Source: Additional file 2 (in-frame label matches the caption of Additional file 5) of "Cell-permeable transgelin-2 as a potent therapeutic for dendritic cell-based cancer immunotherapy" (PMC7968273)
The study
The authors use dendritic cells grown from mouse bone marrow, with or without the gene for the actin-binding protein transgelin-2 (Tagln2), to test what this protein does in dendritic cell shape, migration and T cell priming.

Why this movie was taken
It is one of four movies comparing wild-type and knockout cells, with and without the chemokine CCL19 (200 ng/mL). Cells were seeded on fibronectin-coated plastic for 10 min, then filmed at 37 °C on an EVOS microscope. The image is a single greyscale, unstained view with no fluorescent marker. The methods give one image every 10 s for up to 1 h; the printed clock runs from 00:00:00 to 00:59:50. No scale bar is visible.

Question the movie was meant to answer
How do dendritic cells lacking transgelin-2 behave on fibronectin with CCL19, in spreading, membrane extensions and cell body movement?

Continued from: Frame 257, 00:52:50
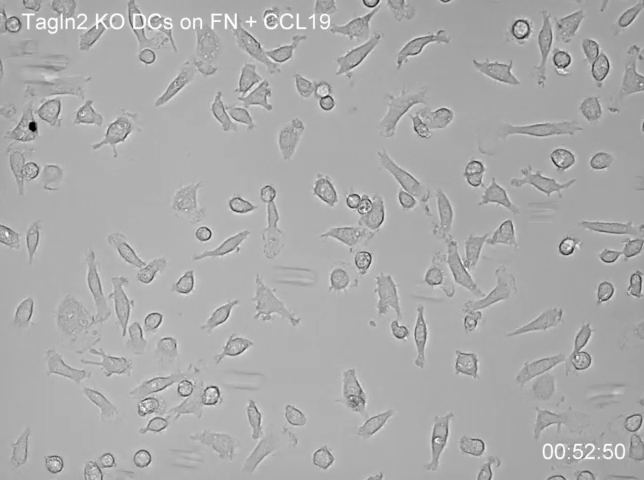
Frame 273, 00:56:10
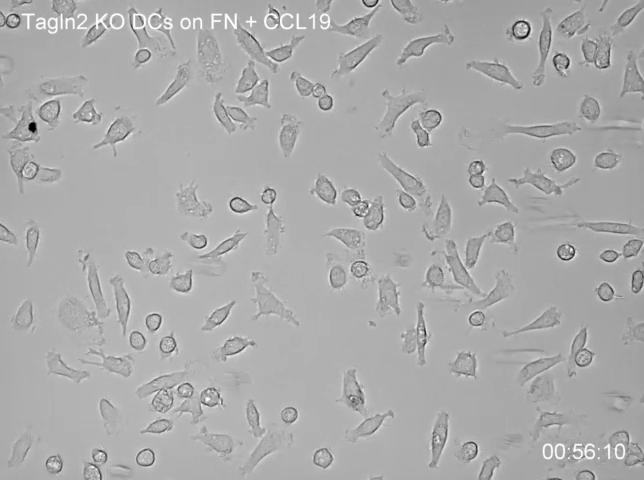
The knockout cells still show both halves of the adhesion cycle. Below and right of centre, a small compact cell closes the short gap to a spindle, stays bunched and spiky until about 55:10, then opens into a pale, ruffled sheet against it by 56:10. That late switch, in roughly a minute, again suggests that integrin engagement and actin assembly can act quickly without transgelin-2. At the upper right, the lower of two touching oval cells shifts upward, less than a cell length, and lengthens beside its partner.

Elsewhere contraction wins. Left of centre, a spindle loses the thin sheet at its free end and then shortens steadily from about 53:30 to a small oval by 56:10, while the cell it touches becomes spikier. In the left cluster, a pale, elongated cell rounds up, and on the right an irregular cell becomes smoothly round, probably as contractility exceeds weak adhesion.

The long cell at the upper right keeps a broad, faint sheet ahead of a body that does not move, so protrusion and travel remain loosely coupled.

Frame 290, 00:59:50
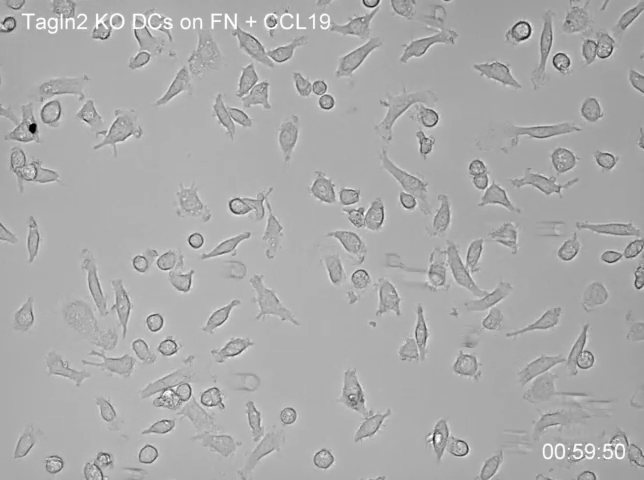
The knockout cells end the hour still making fresh contacts and fronts, with most bodies close to where they were at the start of this interval. Right of centre, a small round cell stays compact until about 58:40, then flattens within roughly a minute into a paler, spiky shape, shifting less than a cell length. Left of centre, the once-tethered cell, which had recoiled onto its branched neighbour and stayed mostly round there for some 25 min, opens from about 57:20 into a branched shape that reaches a pear-shaped cell. Rounding after a failed advance is therefore reversible, and integrin engagement and actin assembly remain quick without transgelin-2.

Travel stays limited. The long cell at the upper right loses much of its faint sheet, which draws back while the body holds, so that front probably never gained enough traction. Below it, an oval cell sends up a ruffled extension and lengthens into it only slightly.

Across the hour, these cells spread, polarised and contracted, but seldom combined traction and rear release into sustained crawling. Whether that is a defect needs the wild-type comparison.

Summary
Dendritic cells grip fibronectin through integrins, extend their edges by actin polymerisation and need myosin II-driven contraction, with adhesion release, to bring the rear forward. CCL19, probably uniform here, should stimulate motility through CCR7 without setting a direction, as in human dendritic cells under agarose (PMC8033042), and no shared direction appeared.

At 00:00 the knockout cells were already mixed: round, spindle-shaped or flattened, many with ruffled edges. Throughout the hour they switched between spreading, polarising and contracting. Rapid spreading occurred early (about 07:30, 12:20) and late (46:40–48:20, 55:10–56:10, about 58:40–59:50). Many fronts were brief or left the body behind. A few cells crawled about a cell length (12:40, 15:10, 28:10, 31:30, 38:40), showing that traction and rear release could be combined. One tethered cell advanced by 12:40, recoiled to its neighbour by 28:10–31:30, stayed mostly round there and spread again from 57:20. Some weakly attached cells lifted off (29:20, 52:30); the first was still floating at 35:10. At 59:50 many spread cells remained near their starting positions.

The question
Partly answered. If the label is right, dendritic cells lacking transgelin-2 attach, spread, ruffle and extend pointed or sheet-like processes on fibronectin with CCL19. Protrusion is therefore not abolished, but it is often unstable, and cell bodies usually move little. Comparing 00:00, 28:10 and 59:50 shows many cells holding their places while their outlines change; 12:40–15:40 and 28:10–31:30 show exceptional short crawls. The companion movie labelled wild type with CCL19 gives a rough comparison. The footprints overlap with themselves, above chance, by about 62% after 10 min here and 59% there, and by about 42% and 40% after 58 min, so staying in place is not obviously peculiar to the knockout. Cells cover less of the field here (about 33% against 42%), which would fit poorer spreading, but cell numbers were not matched and each condition is one field. Whether spreading, protrusion or travel is reduced still needs tracking of single cells in replicate movies. What CCL19 adds cannot be told: the other two movies carry no genotype or chemokine label, and the conflict between label and caption here also needs resolving.

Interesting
First, some cells, such as the branched cell right of centre and the granular cell below the centre, keep position and overall form from 12:40 to 59:50 while neighbours cycle. This could reflect differences in maturity or adhesion. The persistence is clear, the cause unknown. Test by tracking cells, then staining for CCR7, MHC II and active integrin.

Second, cells that stay round for long periods can flatten within one or two minutes, even near the end. This suggests a threshold-like switch, perhaps integrin activation; moderately sure of the timing. Transgelin-2 hinders Arp2/3 branching in vitro (PMC8060441), so its loss might even favour sheet growth, which is a guess here. Test with LifeAct and paxillin reporters, and by varying fibronectin density or blocking integrins or Arp2/3.

Third, the tethered cell's recoil (12:40–31:30) suggests tension against an anchored tail, and its late spreading (57:20) shows that rounding was reversible. I am fairly sure of the recoil, but one cell cannot implicate transgelin-2, and pulling by the neighbour is possible. Test with traction force microscopy, laser cutting of tails, myosin II inhibition and transgelin-2 re-expression.

